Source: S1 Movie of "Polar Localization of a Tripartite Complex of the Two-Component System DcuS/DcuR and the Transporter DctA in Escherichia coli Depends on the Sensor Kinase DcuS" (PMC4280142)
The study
DcuS is a membrane-bound sensor kinase that responds to C4-dicarboxylates such as fumarate. It works with the response regulator DcuR and the transporter DctA. The authors fuse these proteins to fluorescent proteins and use microscopy to ask where they are found in living cells and what determines their location.

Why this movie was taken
It is part of the basic description of DcuS at low amounts. Exponentially growing E. coli JM109 carry plasmid pMW407, which encodes DcuS fused to YFP under an arabinose-inducible promoter. The text cites the movie for cells without induction and under glucose repression; the caption does not state the induction condition. Single panel, greyscale; bright signal is taken to be DcuS-YFP fluorescence. Cells lie on a thin agarose layer. 20 frames; the caption gives 2 s between frames, but the text mentions 200 ms intervals, so the real timing is unsure. Playback 5 frames/s. No scale bar or clock.

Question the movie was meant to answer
How is DcuS-YFP distributed within individual cells, and does that distribution change or stay the same over time?

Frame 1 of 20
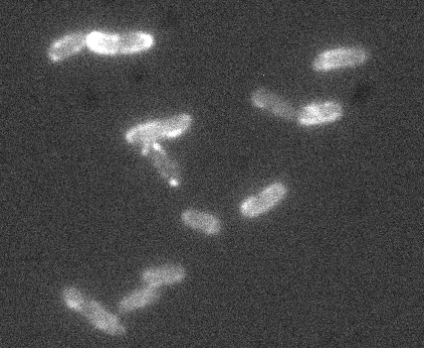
DcuS is a sensor kinase in the inner membrane of E. coli. From other work, its periplasmic domain binds C4-dicarboxylates such as fumarate; the signal crosses the membrane to a cytoplasmic kinase, which phosphorylates DcuR, and DcuR then switches on genes for fumarate uptake and respiration. The transporter DctA associates with DcuS and helps set its response. Here DcuS-YFP reports where the sensor sits, not whether it is signalling, and the movie asks whether each cell keeps that arrangement over time.

At the start, DcuS-YFP already differs between cells in both amount and pattern. The brightest cells have strongly labelled margins around a dimmer interior, as expected for an envelope protein. One faint cell instead concentrates the sensor in compact spots at its two ends, and its longer neighbour carries a patch along one side. Several others look grainy and nearly even, partly because fluorescence from the membrane above and below the focal plane adds to the signal. The uneven amounts probably reflect variable leak from the arabinose promoter or plasmid copy number. Curved polar membrane can look brighter in projection, but the compact spots in such a dim cell suggest real clustering, either functional assemblies or aggregates. One frame cannot show whether they move.

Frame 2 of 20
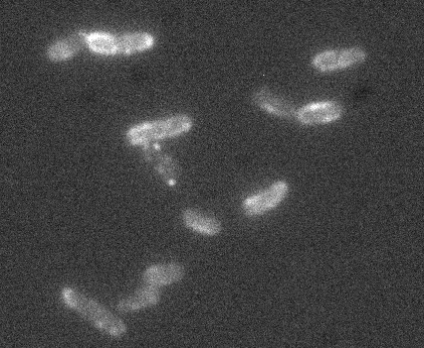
Much of the DcuS-YFP pool rearranges within one interval, while the polar clusters of the faint cell hold their place. Both compact spots stay at opposite ends although each loses roughly a quarter to a third of its signal, whereas the membrane between them barely dims. That fits large or tethered assemblies losing emitters where they sit. Its longer neighbour loses the bright side patch and now has more signal toward its other end, so that patch was not a fixed structure. The faint member of the curved pair loses its polar accumulation and gains one along its flank; the long cell beside the dim pair does the opposite, its flank patch giving way to signal at the adjacent pole.

DcuS probably diffuses laterally in the inner membrane. Other E. coli membrane proteins diffuse at about 0.01 to 0.1 µm²/s (PMC3485324), enough for roughly 0.3 to 0.9 µm in 2 s but only 0.1 to 0.3 µm in 200 ms, which would make the larger shifts harder to explain. Cells rocking or tilting on the agarose could also move labelled membrane in and out of focus, most plausibly in the faint end cell beside the brightest pair. Cell signal falls by about a fifth, probably from YFP bleaching rather than protein loss.

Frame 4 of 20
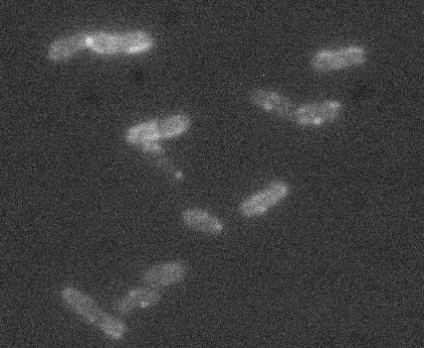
The outer polar cluster of the faint cell no longer stays put. In frame 3 it loses about half its signal together with the membrane next to it, while the inner spot loses much less. Bleaching should not spare one end, so the cell probably tilts on the agarose and carries its outer half away from focus. The outer spot then shifts around the end cap, by about half a cell width over the two intervals, and the inner spot blurs into signal beside the longer neighbour. The cluster may slide within the membrane, or the rolling cell may carry an anchored cluster with it.

DcuS-YFP also shifts in cells whose outlines barely move. The bright-rimmed cell beside the faint curved one loses its nearly continuous margins and shows patches on one flank and at its far pole; the small isolated cell gains a spot at one end. Rolling is less needed here, so lateral diffusion of small DcuS groups is plausible. YFP signal keeps falling, to just over half its starting level, probably by bleaching, so fewer emitting molecules make patches more variable.

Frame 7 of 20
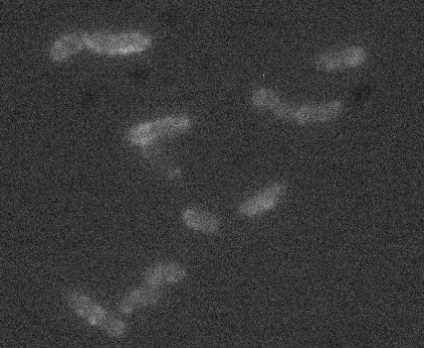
DcuS-YFP keeps redistributing within single cells, and most patches last only about one interval, so they look like passing concentrations rather than fixed assemblies. In the small isolated cell the polar spot gives way to a broader patch, then signal favours the opposite pole. The brightest cell loses both its spot beside its neighbour and its flank patch, then regains signal along the same flank, nearer midcell. The isolated cell beyond the curved pair is the exception: most of its DcuS-YFP moves to one half, opposite the half that began brighter, and stays weighted there for all three frames. A skew over half a cell can thus outlast the compact patches within it, although a lasting tilt would look similar.

The long cell near the dim pair is the most telling: it gains a spot beyond midcell on one flank, which next appears at midcell on the opposite flank, then more faintly back on the first flank, still near the middle. If this is one cluster, it moved close to a cell width, then about two-thirds of one. That is near the limit for membrane diffusion in 2 s and implausible for 200 ms. Separate groups coming into focus, or rolling of the cell, could look the same.

The faint cell's outer cluster spreads, partly re-forms at the pole, then fades. This weakens my case for stable polar clustering, though bleaching and tilt could also hide an intact cluster.

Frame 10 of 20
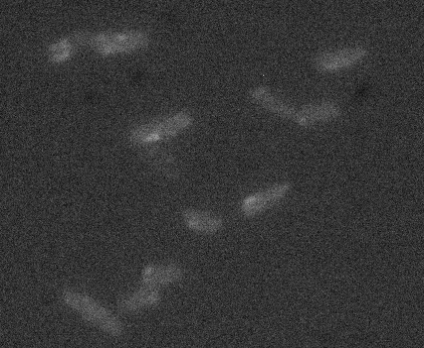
DcuS-YFP still forms and loses local concentrations as total signal falls to about a quarter of its start. Bleaching alone can only dim a site, so local gains need molecules arriving, refocusing as a cell rolls, or YFP blinking back on. The faint cell's longer neighbour shows this best: signal at its pole and adjoining flank evens out, then a compact patch appears on the flank near the faint cell, brighter than anything that cell had one frame earlier. The cell between the small isolated cell and the curved pair carries a small spot at one pole for two frames, then gathers signal near the opposite pole.

The long cell beside the dim pair holds its polar accumulation for two frames before evening out, and the isolated cell beyond the curved pair stays weighted to the same half until it switches in frame 10. No shared direction or rhythm appears across cells, which probably favours random diffusion of small, variable DcuS groups over a driven oscillation. Poles may retain them briefly, but none holds a lasting cluster here. The faint cell's outer spot is lost, yet a weak spot appears partway along the same cell and stays put for two frames before fading. The polar cluster may have moved inward, or a separate group may have come into focus.

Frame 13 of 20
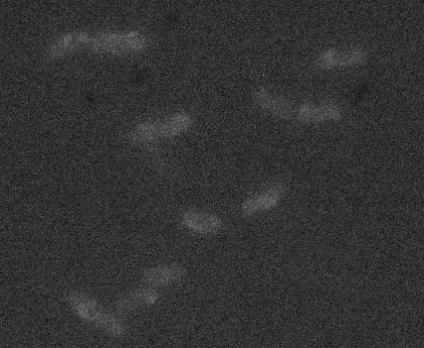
DcuS-YFP keeps redistributing in most cells, but one group now stays put away from the poles. In the long cell beside the dim pair a spot appears on one flank, about a third of the way along the cell, and remains at that site for all three frames as it broadens and dims. A pole is therefore not needed for DcuS to linger, and retention times vary. The compact flank patch in the faint cell's longer neighbour disappears within one interval; the cell then evens out before signal gathers toward both ends, leaving midcell weaker. That two-lobed pattern arose too fast to be division and probably reflects redistribution or tilt, perhaps over an existing constriction. A large, insoluble aggregate would be expected to persist, so the patch's loss favours a small group that disperses, leaves focus or bleaches.

In the isolated cell beyond the curved pair, DcuS-YFP marks one pole, then favours the opposite half and stays weighted there in the next frame. Carrying one cluster over half a cell length in 2 s would strain membrane diffusion, and 200 ms would make it implausible. Separate groups appearing and fading fit better, which also weakens a single-cluster reading of the earlier spots in the long cell.

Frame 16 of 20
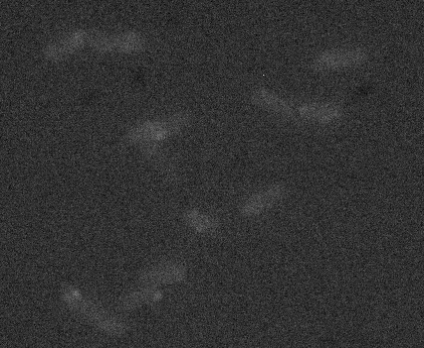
DcuS-YFP now lingers at some poles while continuing to redistribute elsewhere, so poles can be temporary holding sites, though they keep it no longer than the off-midcell site in the long cell just did. In that cell beside the dim pair, the off-midcell spot gives way to one at the outer pole, which stays near that end for three frames while the rest of the cell dims. The bright-rimmed cell of the curved pair and the small isolated cell each hold a polar spot for two frames, then lose it. The dim pair's lower cell weakens, then regains a spot at the same pole and keeps it for two frames.

Membrane curvature, polar lipids or slow diffusion of larger DcuS groups could cause this retention. At 200 ms per frame, however, slow diffusion alone might be enough.

In the faint cell's longer neighbour, the two-lobed pattern disappears: signal shifts toward one end, then forms a patch near midcell while the far end fades. This weakens my suggestion of an existing constriction and favours redistribution or rocking. With YFP at about a seventh of its starting signal, only a few emitters may make up these spots.

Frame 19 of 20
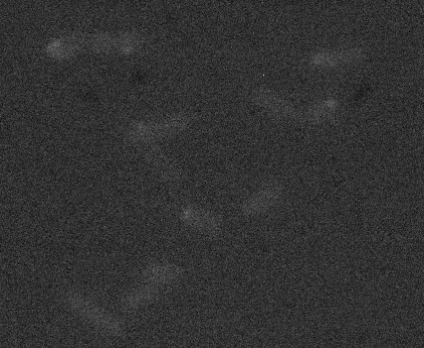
DcuS-YFP keeps changing place, and the poles still hold it only briefly. The long cell beside the dim pair loses its outer polar spot over two intervals, and the dim pair's lower cell loses its spot in one. Elsewhere signal builds near ends: the bright-rimmed cell of the curved pair favours its far end for three frames, the small isolated cell for two, and the cell between them carries a spot near one pole for two frames, then loses it. The faint cell's longer neighbour, having lost its midcell patch, shows a weak spot at one pole and then a little inside it.

In the end cell of the brightest touching group, signal passes from the inner end to one flank, then lies stretched along the opposite flank, then gathers at the outer pole. A single DcuS group would have to cross the cell as well as travel along it, so rolling or separate groups explain this at least as well.

Poles may hold DcuS for a frame or two without anchoring it, but the edge-on view of polar membrane could exaggerate even this. With about a tenth of the YFP signal left, a few molecules' movement or blinking could make a spot.

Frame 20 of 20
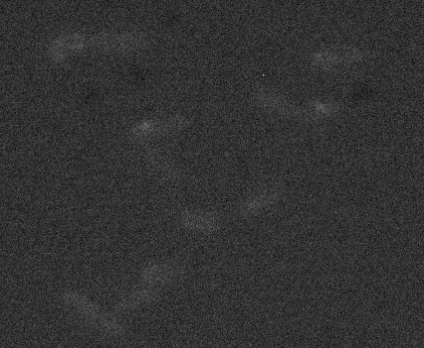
DcuS-YFP ends the movie still redistributing, with no spot settled for good. In the end cell of the brightest touching group, the pool gathered at the outer pole spreads back along the cell within one interval, so arrival there did not anchor it. In the bright-rimmed cell of the curved pair, the spot near the far pole is replaced by a compact one at midcell, about half a cell width away. This is perhaps a single DcuS group diffusing inward, which 2 s would easily allow, though a second group appearing would look the same. The faint cell's longer neighbour does the reverse of spreading: its weak, broad signal near one pole tightens into a brighter compact spot just inside that pole.

Cell positions barely change, so drift cannot explain this, but rolling and YFP blinking still could. Overall, the movie favours a changing DcuS distribution with brief retention both at poles and along the sides. Bleaching and the uncertain frame interval prevent a firm estimate of speed or cluster size.

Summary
DcuS is an inner-membrane sensor kinase. From other work, it detects fumarate and related C4-dicarboxylates, works with DctA, and phosphorylates DcuR to switch on genes for their use. DcuS-YFP reports its position, not its signalling. The movie spans about 38 s at 2 s per frame, or 3.8 s at 200 ms.

At 0 s, cells differed in DcuS amount; bright cells had labelled margins and one faint cell had compact spots at both ends. By frame 4 (6 s, or 0.6 s), the faint cell's outer spot had shifted around its end, and by frame 8 (14 s, or 1.4 s) it was lost. Patches came and went along flanks, poles and near midcell, without shared direction or rhythm. Most compact patches lasted one frame, but one stayed off midcell for three (frames 11 to 13), some polar spots lasted two or three (around frame 16; 30 s, or 3 s), and one isolated cell stayed weighted to one half for five (frames 5 to 9). Lateral diffusion of small DcuS groups probably explains much of this. YFP bleached throughout, to about a quarter by frame 10 and a tenth by frame 20, so late patterns may reflect few emitters.

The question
DcuS-YFP is unevenly distributed within individual cells, and that distribution changes from frame to frame. The movie answers this partly. Frame 1 shows rims, patches and polar spots; frames 4 and 10 show new patterns in nearly stationary cells while signal is still useful. Frame 16 shows spots at several poles, and frame 20 a spot at midcell in the bright-rimmed cell of the curved pair, so polar placement is not fixed. Changing patterns are clear, but protein movement is not fully separated from cell rolling, focus or blinking. The paper's CitA-YFP movie, of another sensor kinase, shows similar short-lived patches and similar bleaching, so this behaviour is not special to DcuS. The uncertain interval prevents a diffusion estimate, and unknown induction limits the link to expression level.

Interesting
1. Poles may hold DcuS briefly without anchoring it (frame 16), but any preference is weak here. In four cells clear of neighbours, the brightest point lay in the two end fifths in about 31% of frames, close to their 32% or so of the cell area, and CitA-YFP gave much the same. Earlier work did report clustering of DcuS and CitA (PMC3795677), so these cells may hold too little DcuS, or be followed too briefly, to show it. Confidence in polar retention is low, because polar membrane seen edge-on also looks bright. Compare spot lifetimes with a uniform membrane dye, in cardiolipin-deficient mutants and at several DcuS amounts.

2. The dimmest of the early cells had the clearest polar spots (frame 1), so clustering may not simply follow high expression. They could be functional assemblies or aggregates. Confidence is low: this is one cell, which probably tilted; its outer spot was lost by frame 8 while a weak spot appeared partway along it. Measure clustering against DcuS amount in many cells, with a monomeric tag, DctA co-imaging and a fumarate response assay.

3. Margins gave way to sparse patches as YFP faded (frames 1 to 20). Small emitter numbers probably explain this, with moderate confidence; real clustering is the alternative. Track photoactivatable DcuS at a known interval, including in fixed cells to measure blinking and imaging noise.

